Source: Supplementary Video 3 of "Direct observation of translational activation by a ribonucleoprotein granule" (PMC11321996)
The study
The authors use the SunTag system to image translation of single nanos mRNAs in Drosophila eggs and embryos, and study how it is regulated in the germplasm (posterior cytoplasm containing germ granules) and elsewhere (called soma).

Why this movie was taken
It belongs to the live measurements of translation kinetics. SunTag-Nanos peptides are bound by scFv-GFP (white on black); the paper treats bright spots as translation sites (polysomes on suntag-nanos mRNA). By the methods, these are unfertilized eggs carrying a UAS-suntag-nanos transgene, posterior pole on the coverslip, imaged by Airyscan confocal in the GFP channel only; each frame is probably a maximum projection of 25 planes 150 nm apart. Single panel. The caption mentions no photobleaching and does not say whether the field is germplasm or soma, or whether the transgene is wild type or SRE mutant. Frames are 10 s apart; the printed clock runs from 0 to 290 s. Scale bar 1 µm.

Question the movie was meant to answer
How do the position and brightness of individual spots behave over about 5 min?

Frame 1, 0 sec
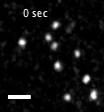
In this unfertilized egg, a handful of nanos mRNAs appear to be under active translation: nine compact, bright scFv-GFP spots stand well above the surrounding cytoplasm. As each ribosome makes the SunTag array, scFv-GFP binds the emerging epitopes, so an mRNA carrying several ribosomes concentrates many GFPs in one place. Finished peptides leave and disperse; some of the faint specks between the spots may be such released proteins, though noise or weakly translated mRNAs would look similar.

Nanos patterns the posterior of the embryo and supports germ cell development. From other work, its mRNA is translated in association with germ granules in the germplasm, while Smaug, bound to SREs in the 3′UTR, represses it in the soma. Which compartment or transgene this is cannot be told here, since neither mRNA nor granules are labelled.

The spots already differ in brightness, probably reflecting different loads of nascent peptide, although the brightest look saturated. Most are roughly 0.3–0.4 µm across, and a few are elongated or lopsided, which could mean neighbouring polysomes, clustered mRNAs or slight motion. One frame gives loading, not rate. The coming minutes will test whether each site stays anchored and whether initiation keeps replacing the peptides that ribosomes release.

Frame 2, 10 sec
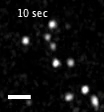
The polysomes move independently of one another while staying loaded with nascent SunTag-Nanos. Nine bright scFv-GFP spots are still present and can be matched by nearest position, though a 10 s gap leaves some identities inferred. Two sites on one side of the field seem to have moved almost 0.5 µm, while the close pair and the lowest site shifted less than 0.1 µm. Others went 0.15–0.3 µm in differing directions, so drift of the whole egg cannot explain it. Diffusion or local cytoplasmic flow probably carries the mRNAs, with some perhaps more tethered than others; one step cannot separate these.

The close pair and one of the far-moving sites look dimmer. Peptide release could do that, but so could a slight change in depth or detection noise. Since translating this long reporter should take minutes, survival over 10 s shows that the nascent chains remain together, not yet that new ribosomes are initiating.

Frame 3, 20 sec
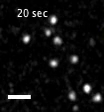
All nine polysomes keep their nascent SunTag-Nanos, but part of their movement is now shared. Eight shift in roughly the same direction by about 0.1–0.3 µm, and the two uppermost keep their spacing, so cytoplasmic flow or drift of the egg probably carries them together. Independent motion remains: the two mid-field sites separate from about 0.65 to 0.9 µm, so they are not rigidly joined.

One member of the close pair that looked dim at 10 s is now brighter, broader and two-lobed, possibly two mRNAs partly resolved or one polysome moving during acquisition. Meanwhile the brighter mid-field site and one lower site dim. At a few amino acids per second, as measured in other systems, each ribosome would add only one or two epitopes in 10 s, so the recovery favours depth or detection changes over new synthesis. A tenth, dim spot near the lower edge sits close to an earlier faint smear; it may have moved into view rather than begun translating.

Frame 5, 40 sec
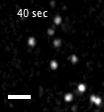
All nine established polysomes stay loaded with nascent SunTag-Nanos, and their motion no longer looks like drift of the whole egg. Over 20 s, three upper sites move about 0.1–0.25 µm in one direction, while two lower sites move a similar distance the opposite way; the mid-field pair shows almost no net change. Local cytoplasmic shear plus diffusion would fit, as would independent motion. One lower site first moved outward, then reversed.

The lowest outer site, lopsided at 20 s and double-peaked at 30 s, now splits into two lobes about 0.25 µm apart. It probably contains two neighbouring polysomes, although one mRNA with spread-out ribosomes remains possible. The bright site beside it was lobed only at 30 s and is compact again, so a single lobed frame is weak evidence for multiple mRNAs.

Upper and mid-field sites mostly dim, while one lower site brightens. Separate mRNAs have no obvious reason to release peptides regionally, so altered depth or tilt seems likelier than coordinated runoff, with bleaching also possible for the losses.

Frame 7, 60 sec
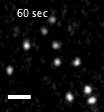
All nine polysomes still hold nascent SunTag-Nanos, and a tenth translation site has come into view. The newcomer, on the flank below the three upper outer sites, is absent at 40 s, dim at 50 s and bright at 60 s. Probably an already loaded polysome moved into the imaged depth: building a full load through new initiation should take minutes, although sudden unmasking of epitopes cannot be excluded.

The three upper outer sites shift 0.24–0.29 µm toward that flank, while the two bright lower sites approach each other, closing from about 0.8 to 0.5 µm, mostly in the first 10 s. Local flow plus diffusion still fits, and a common tether looks unlikely.

The two-lobed site is a single spot by 50 s, slightly elongated at 60 s. That weakens the case for two mRNAs, though two could now overlap in projection. The mid-field site nearest the lower cluster dims, then recovers, which argues against bleaching or runoff there; depth changes fit better.

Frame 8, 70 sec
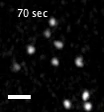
The newcomer polysome has already lost about half of its signal, 20 s after first appearing. Its scFv-GFP spot is dim and diffuse at 70 s and lies about 0.35 µm further in, if it is the same site. Rising and fading this fast fits a loaded mRNA passing through the edge of the imaged depth better than a burst of translation: in the same study's bleaching movies, bleached sites need about a minute to regain half their signal. Abrupt release of its nascent chains could also explain the fading.

The other nine polysomes stay loaded. The three lower sites move outward together by about 0.3 µm, nearly keeping their spacing, while the upper outer sites shift 0.1–0.26 µm and the mid-field sites only 0.1–0.13 µm. Local cytoplasmic flow probably carries the lower group, though a shared structure could too.

The mid-field site nearest that group dims again and becomes notched, so its brightness is fluctuating. Two mRNAs, spread-out nascent chains or movement during the stack could give this shape.

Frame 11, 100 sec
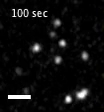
Two polysomes in the lower cluster come together until their nascent SunTag-Nanos signals overlap. Their separation falls from about 0.48 to 0.35 µm by 90 s, then to two bright lobes about 0.28 µm apart at 100 s. The outer site dims and briefly lobes at 80 s, then must jump about 0.6 µm in the last step if it is one of those lobes, so identities are uncertain. Probably two separately loaded mRNAs crossed in projection; physical clustering is possible, but a doubling of translation is not implied.

The third lower site moves inward about 0.27 µm in the same last step and the mid-field site nearest the cluster about 0.3 µm, whereas the other sites move less, again suggesting local flow.

That mid-field site lost its notch by 80 s, so the notch is weak evidence for two mRNAs. The newcomer stays faint, as expected if it left the imaged depth or released its chains. One upper site dims while another brightens, arguing against uniform bleaching alone.

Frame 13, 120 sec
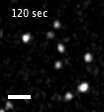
The polysomes stay loaded, but one is now clearly in transit. The bright, isolated site on the newcomer's flank travels about 0.6 µm in 20 s. At 110 s its scFv-GFP signal is split into two lobes with a fainter tail reaching back toward its earlier position, and by 120 s it is compact again. One polysome displaced while the planes were being collected would explain this well, so my 40 s reading of a lobed site as probably two polysomes is weakened. Flow or transport is possible; diffusion alone could also carry it this far.

The overlapping lower pair keeps about 0.25 µm spacing at 110 s, with its axis turned, then becomes one saturated, slightly elongated spot. The two probably overlap, although one may have left the imaged depth; nine resolved sites become eight.

The faint newcomer disappears, while two other spots appear near the field corner at 110 s, probably loaded mRNAs moving into view. The third lower site dims by 120 s, too briefly to infer runoff.

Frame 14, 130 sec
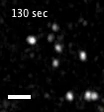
The two overlapping polysomes separate into distinct neighbours again, which supports overlap at 120 s over one having left the imaged depth. The single saturated scFv-GFP spot becomes two lobes of similar brightness, about 0.27 µm apart, bringing the count back to nine. One polysome caught moving during the stack could also look double, but two sites were tracked into this cluster.

The pair's midpoint shifts outward by about 0.5 µm, while the third lower site, less than a micron away, barely moves. The pair also returns to nearly its 100–110 s spacing. Broad flow predicts neither, so the two mRNAs may share a carrier or local structure; chance proximity remains possible. Elsewhere, sites on opposite flanks each move inward by about 0.25 µm, again excluding uniform drift.

The third lower site regains its brightness within 10 s, too fast for a reloaded polysome, so its dimming probably reflected depth. The two corner spots disappear, probably leaving the imaged volume.

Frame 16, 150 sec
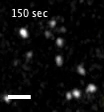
The closely paired polysomes have probably separated, so the shared carrier or local structure I suggested at 130 s now looks unlikely, or at least not durable. By nearest-position matching, their spacing grows from about 0.27 µm to 0.6 µm by 140 s and 0.7 µm by 150 s. The inner one then approaches the third lower site to within about 0.35 µm. Identities could have swapped, but the two were more likely chance neighbours.

In the last step most upper and mid-field polysomes move away from the lower cluster by 0.1–0.3 µm, while the mid-field site nearest that cluster moves about 0.47 µm toward it. This traveller becomes dim and smeared, probably from motion or depth rather than peptide release.

A new, weak site appears on the flank at 140 s, about 0.65 µm below the bright upper flank site, and persists at 150 s; others show beside the upper column and at the lower corner. They are polysomes entering the imaged depth or lightly loaded mRNAs. The faint site next to the uppermost one is not new: it is one of the original nine, dim since 30 s and still about 0.5 µm from its neighbour. The upper flank site stays saturated, so small load changes there would be invisible.

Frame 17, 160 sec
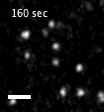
The lower polysomes scatter, so the close approach at 150 s was passing proximity rather than a lasting shared carrier. By nearest-position matching, the inner site and the third lower site part from about 0.35 to 0.8 µm, while the outermost moves roughly 0.55 µm to the field edge. There its SunTag-Nanos signal shows two lobes about 0.2 µm apart, probably motion during the stack, though a second polysome arriving is possible. Upper and mid-field sites shift only 0.05–0.25 µm, so the spreading is local, from divergent flow or diffusion.

The mid-field polysome that was smeared at 150 s becomes compact and brighter, and so does the new flank site. Recovery within 10 s supports motion or depth over peptide release. The faint polysome next to the uppermost one moves with it again, as it has in most intervals since the start, so the two may sit on a shared structure; the other faint upper spot blurs into background.

All nine sites remain loaded at 160 s. If elongation takes several minutes, that hints at, but cannot yet prove, continuing initiation.

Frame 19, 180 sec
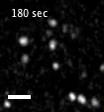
One of the nine long-tracked polysomes drops out for the first time. The mid-field site nearest the lower cluster is still compact and bright at 170 s, but by 180 s only a dim spot lies about 0.35 µm away, and a bright one has appeared at the field edge. The polysome may have left the imaged depth, released its nascent SunTag-Nanos, or jumped roughly 1 µm to the edge, well beyond earlier steps. Depth is my preferred guess, since this site has dimmed and recovered before and ribosomes should finish over minutes, not all within 10 s.

The uppermost site's faint partner reaches its weakest, about a fifth of its neighbour's signal at 170–180 s, while the neighbour holds steady. Because the two move together, a shared change of depth should dim both; a falling ribosome load is a real alternative here.

The lower polysomes regroup. The inner one moves about 0.38 µm while its neighbour stays put, halving their spacing to 0.43 µm; then both shift outward, still within 0.5 µm of each other. One such step cannot show a tether. The outermost, two-lobed at 160 s, is single at 170 s, favouring motion over a second polysome.

The lower-corner spot persists, so it is probably another translating mRNA.

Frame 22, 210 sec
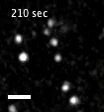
The missing mid-field polysome does not return, unlike earlier dimmings that recovered within about 10 s. The dim spot near its last position fades into background by 210 s, and the bright edge spot leaves the field. The mRNA may have left the imaged depth, but release of its nascent chains is still possible.

The flank site that appeared at 140 s doubles to very bright between 180 and 190 s and stays saturated. Bleached sites in the same study's companion movies regain at most about a fifth of their signal in 10–20 s, so depth or motion probably set this jump, although the slow rise before it could include loading. The faint partner of the uppermost site more than doubles over 30 s at about 0.4 µm spacing while its neighbour stays level. As the two usually move together, renewed loading is at least as plausible as better focus.

In the lower cluster, the inner two separate from about 0.45 to nearly 0.8 µm by 200 s, so their brief joint shift was not a tether. The outermost fades and closes on its neighbour, leaving at most a shoulder by 210 s, probably from overlap or depth. A weak lobe beside the inner site lasts two frames despite changing motion, perhaps a second, lightly loaded mRNA.

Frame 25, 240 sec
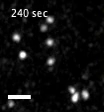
Most polysomes keep their nascent SunTag-Nanos at 4 min, so initiation is probably continuing. Single-mRNA studies in mammalian cells give 2–6 amino acids per second [PMC13090027], and in the same study's bleaching movies dark sites regain half their signal in about a minute and most of it in about two. If that recovery is mainly new synthesis, a site without initiation should have emptied by now, though saturation and depth still hide modest losses.

The flank site and its upper neighbour close from about 0.8 to 0.5 µm by 220–230 s, then return to 0.8 µm, another passing encounter rather than binding.

In the last step the inner two lower polysomes close from about 0.6 to 0.35 µm, and a third bright site appears beside them where only a faint speck lay nearby. This may be the outermost site re-emerging from overlap or depth, or a different loaded mRNA; 10 s is too short to build a polysome. A weak spot also flickers about 0.5 µm from where the mid-field polysome was lost.

The faint upper polysome pauses at 220–230 s, then reaches its brightest since 20 s. It stays 0.4–0.55 µm from its neighbour, so a shared environment is possible. The inner site's weak lobe is gone by 220 s, weakening the case for a second mRNA.

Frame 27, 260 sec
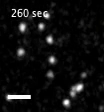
Two upper polysomes separate further while staying loaded, supporting a passing encounter over a shared tether. The flank site and its upper neighbour part from about 0.8 to 0.95 and then 1.1 µm, mostly because the neighbour moves about 0.3 µm per step. The flank site barely moves in the last step but dims; depth or peptide release could explain that.

The lower polysomes also rearrange. The lowest moves away in two steps of 0.2–0.25 µm, leaving a bright site with two weaker lobes by 260 s. Nearest-position matching is ambiguous here, so the lobes may be separate mRNAs or motion during the stack.

A weak spot beneath the mid-field sites brightens by 260 s. It lies over 1 µm from where a polysome was lost at 180 s, so it is more likely another mRNA; reloading this fast is unlikely. A second weak spot, about 0.35 µm from that lost position, has been intermittently visible since 230 s and is the better candidate for its return.

The uppermost site's partner has now brightened roughly fourfold since its low at 170–180 s, over a time long enough for reloading. It remains about 0.5 µm from its neighbour, and the pair has moved together through most of the movie, which points to a shared structure more than chance.

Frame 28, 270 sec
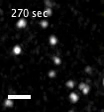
The lower polysomes now resolve as four sites, so the weak lobes at 260 s were probably separately translating mRNAs rather than one polysome smeared by motion. One site stands alone, two remain about 0.2 µm apart, and the lowest has probably moved roughly 0.4 µm back toward them. Nearest-position matching is ambiguous, so identities could have swapped.

The flank polysome, dim at 260 s, returns to saturation within 10 s. That argues against peptide release and for a change in depth, since new initiation could not reload it so fast. It moves outward by about 0.2 µm while the mid-field sites shift 0.1–0.25 µm the other way, consistent with local cytoplasmic shear or diffusion. The upper pair keeps its roughly 0.55 µm spacing; the partner holds the signal it had regained, while the uppermost site is overprinted by the clock and cannot be judged.

The weak site beneath the mid-field persists and sharpens, so it is probably a translating mRNA. The weak spot near the lost mid-field site dims again and lies 0.3 µm off, so it may not be a stable polysome. The lower-corner polysome, partly hidden by the scale bar at 260 s, is fully visible again and is not newly translating.

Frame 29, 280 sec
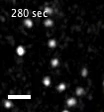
The polysomes move as two opposed groups in this interval, but that is weak evidence for flow. The lower and mid-field sites mostly shift the same way, by 0.13–0.45 µm, while the uppermost site's partner, the flank site and its upper neighbour move 0.15–0.33 µm in roughly the opposite direction. Cytoplasmic shear would fit; yet over the whole movie so far most pairs of tracked sites show little correlation in their steps, so independent motion that happens to align is also likely.

The two lower sites that were 0.2 µm apart are replaced by one dim, notched site. Overlap alone would leave a maximum projection at least as bright as the stronger of the two, so at least one probably changed depth; peptide release remains possible. This weakens, without overturning, my 270 s count of four separate lower sites.

The site beneath the mid-field becomes as bright as the established ones, and a neighbouring lower site brightens too. Ten seconds is too short to reload ribosomes, so better focus is likelier. The weak spot near the lost mid-field site strengthens, so a translating mRNA is probably there. The uppermost site's partner stays about 0.5 µm from it as their axis turns, still compatible with a shared structure.

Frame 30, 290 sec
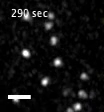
Most of these nanos mRNAs remain heavily loaded at 290 s, longer than the roughly two minutes in which bleached sites in the companion movies regain most of their signal, so continuing initiation remains likely. Saturation, movement in depth and uncertain matches between frames still prevent a rate estimate.

The opposed groups of 280 s are gone. The flank site moves inward about 0.25 µm and its upper neighbour goes the other way, partly behind the clock. The uppermost site and its partner close from about 0.55 to 0.45 µm. Lower sites shift by about 0.1–0.4 µm, again without a lasting direction, so steady streaming is unlikely.

The dim, notched lower site brightens and again shows two lobes about 0.2 µm apart, making two neighbouring mRNAs more plausible. A bright site beside it leaves only diffuse, weak signal about 0.3 µm away. Depth change is likelier, though release of its SunTag-Nanos cannot be excluded without a later frame. Near the position of the lost mid-field polysome, the weak spot now approaches the dimmer established sites. It has gained over about a minute, slowly enough for ribosome loading, but it cannot be shown to be the same mRNA.

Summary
SunTag-Nanos peptides emerging from ribosomes recruit scFv-GFP, so a heavily translated nanos mRNA appears as a bright spot. At 0 s this unfertilized egg shows nine such polysomes, and bright sites remain in every frame through 290 s. Sites that can be followed move locally, with median steps of 0.10–0.19 µm per 10 s and occasional steps near 0.5 µm. Most pairs of sites do not move together over the whole movie (mean step correlation about 0.1), so sustained cytoplasmic flow, which I often invoked, is not supported; brief shared shifts do occur. Two lower sites overlap at 100–120 s and separate by 150 s. The mid-field site nearest the lower cluster is lost between 170 and 180 s. A flank site appears at 140 s and is saturated from 190 s, and another brightens below the mid-field by 280 s.

Bleached sites in the same study's companion movies regain half their signal in about a minute and most of it in about two, while unbleached ones stay level. If this is mainly new synthesis, five minutes of persistence spans more than one replacement of the nascent chains, so continuing initiation is likely. Exchange of scFv-GFP or display saturation could make recovery look faster. I also leaned heavily on depth: a 25-plane maximum projection should capture much axial movement, so motion during acquisition and real load changes deserve more weight.

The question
The movie answers this partly. Position is the clearer part: polysomes are mobile but mostly stay local. The upper and mid-field column keeps its order throughout, whereas the lower cluster rearranges and identities there are uncertain. Brightness fluctuates without a uniform decline: total signal at the end is close to that at the start, so bleaching is minor. The uppermost site falls to about half by 100 s and partly recovers, the third column site is brighter at the end, and the flank site dims at 260 s and recovers by 270 s. The site lost at 180 s could have released its peptides or left the volume. Saturation, 10 s sampling and the missing mRNA label prevent measurement of initiation, elongation or on–off switching, and germplasm cannot be distinguished from soma.

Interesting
1. The uppermost polysome and its partner, both among the original nine, stay 0.40–0.64 µm apart for 290 s and their steps correlate at about 0.7, unlike a third site equally close to the partner. They probably share a structure. A germ granule is one candidate, but none is labelled. My confidence in the coupling is high, in its cause low. Two-colour imaging of mRNA with granule and cytoskeletal markers would test it.

2. Some signals change slowly enough to be real changes in load. The same partner fades strongly by 170–180 s, then regains its starting signal by 280 s, while its neighbour changes much less. After the 180 s loss, a weak spot near that position strengthens from about 230 to 290 s. Bursts of initiation would fit; depth and uncertain identity remain alternatives. Tracking labelled mRNA in 3D would separate them.

3. Other sites dim and recover within 10 s, faster than bleached sites refill. The fluctuation is real in the images, but motion, changed epitope access or peptide release could underlie it. Faster imaging with an mRNA reference, plus harringtonine or puromycin, could separate these.

4. The lowest site of the column wanders about half as far as a free walk with its own steps would, so it may be confined; the next one up is suggestive, and the upper two are compatible with free diffusion. I am moderately sure of this for one site only.

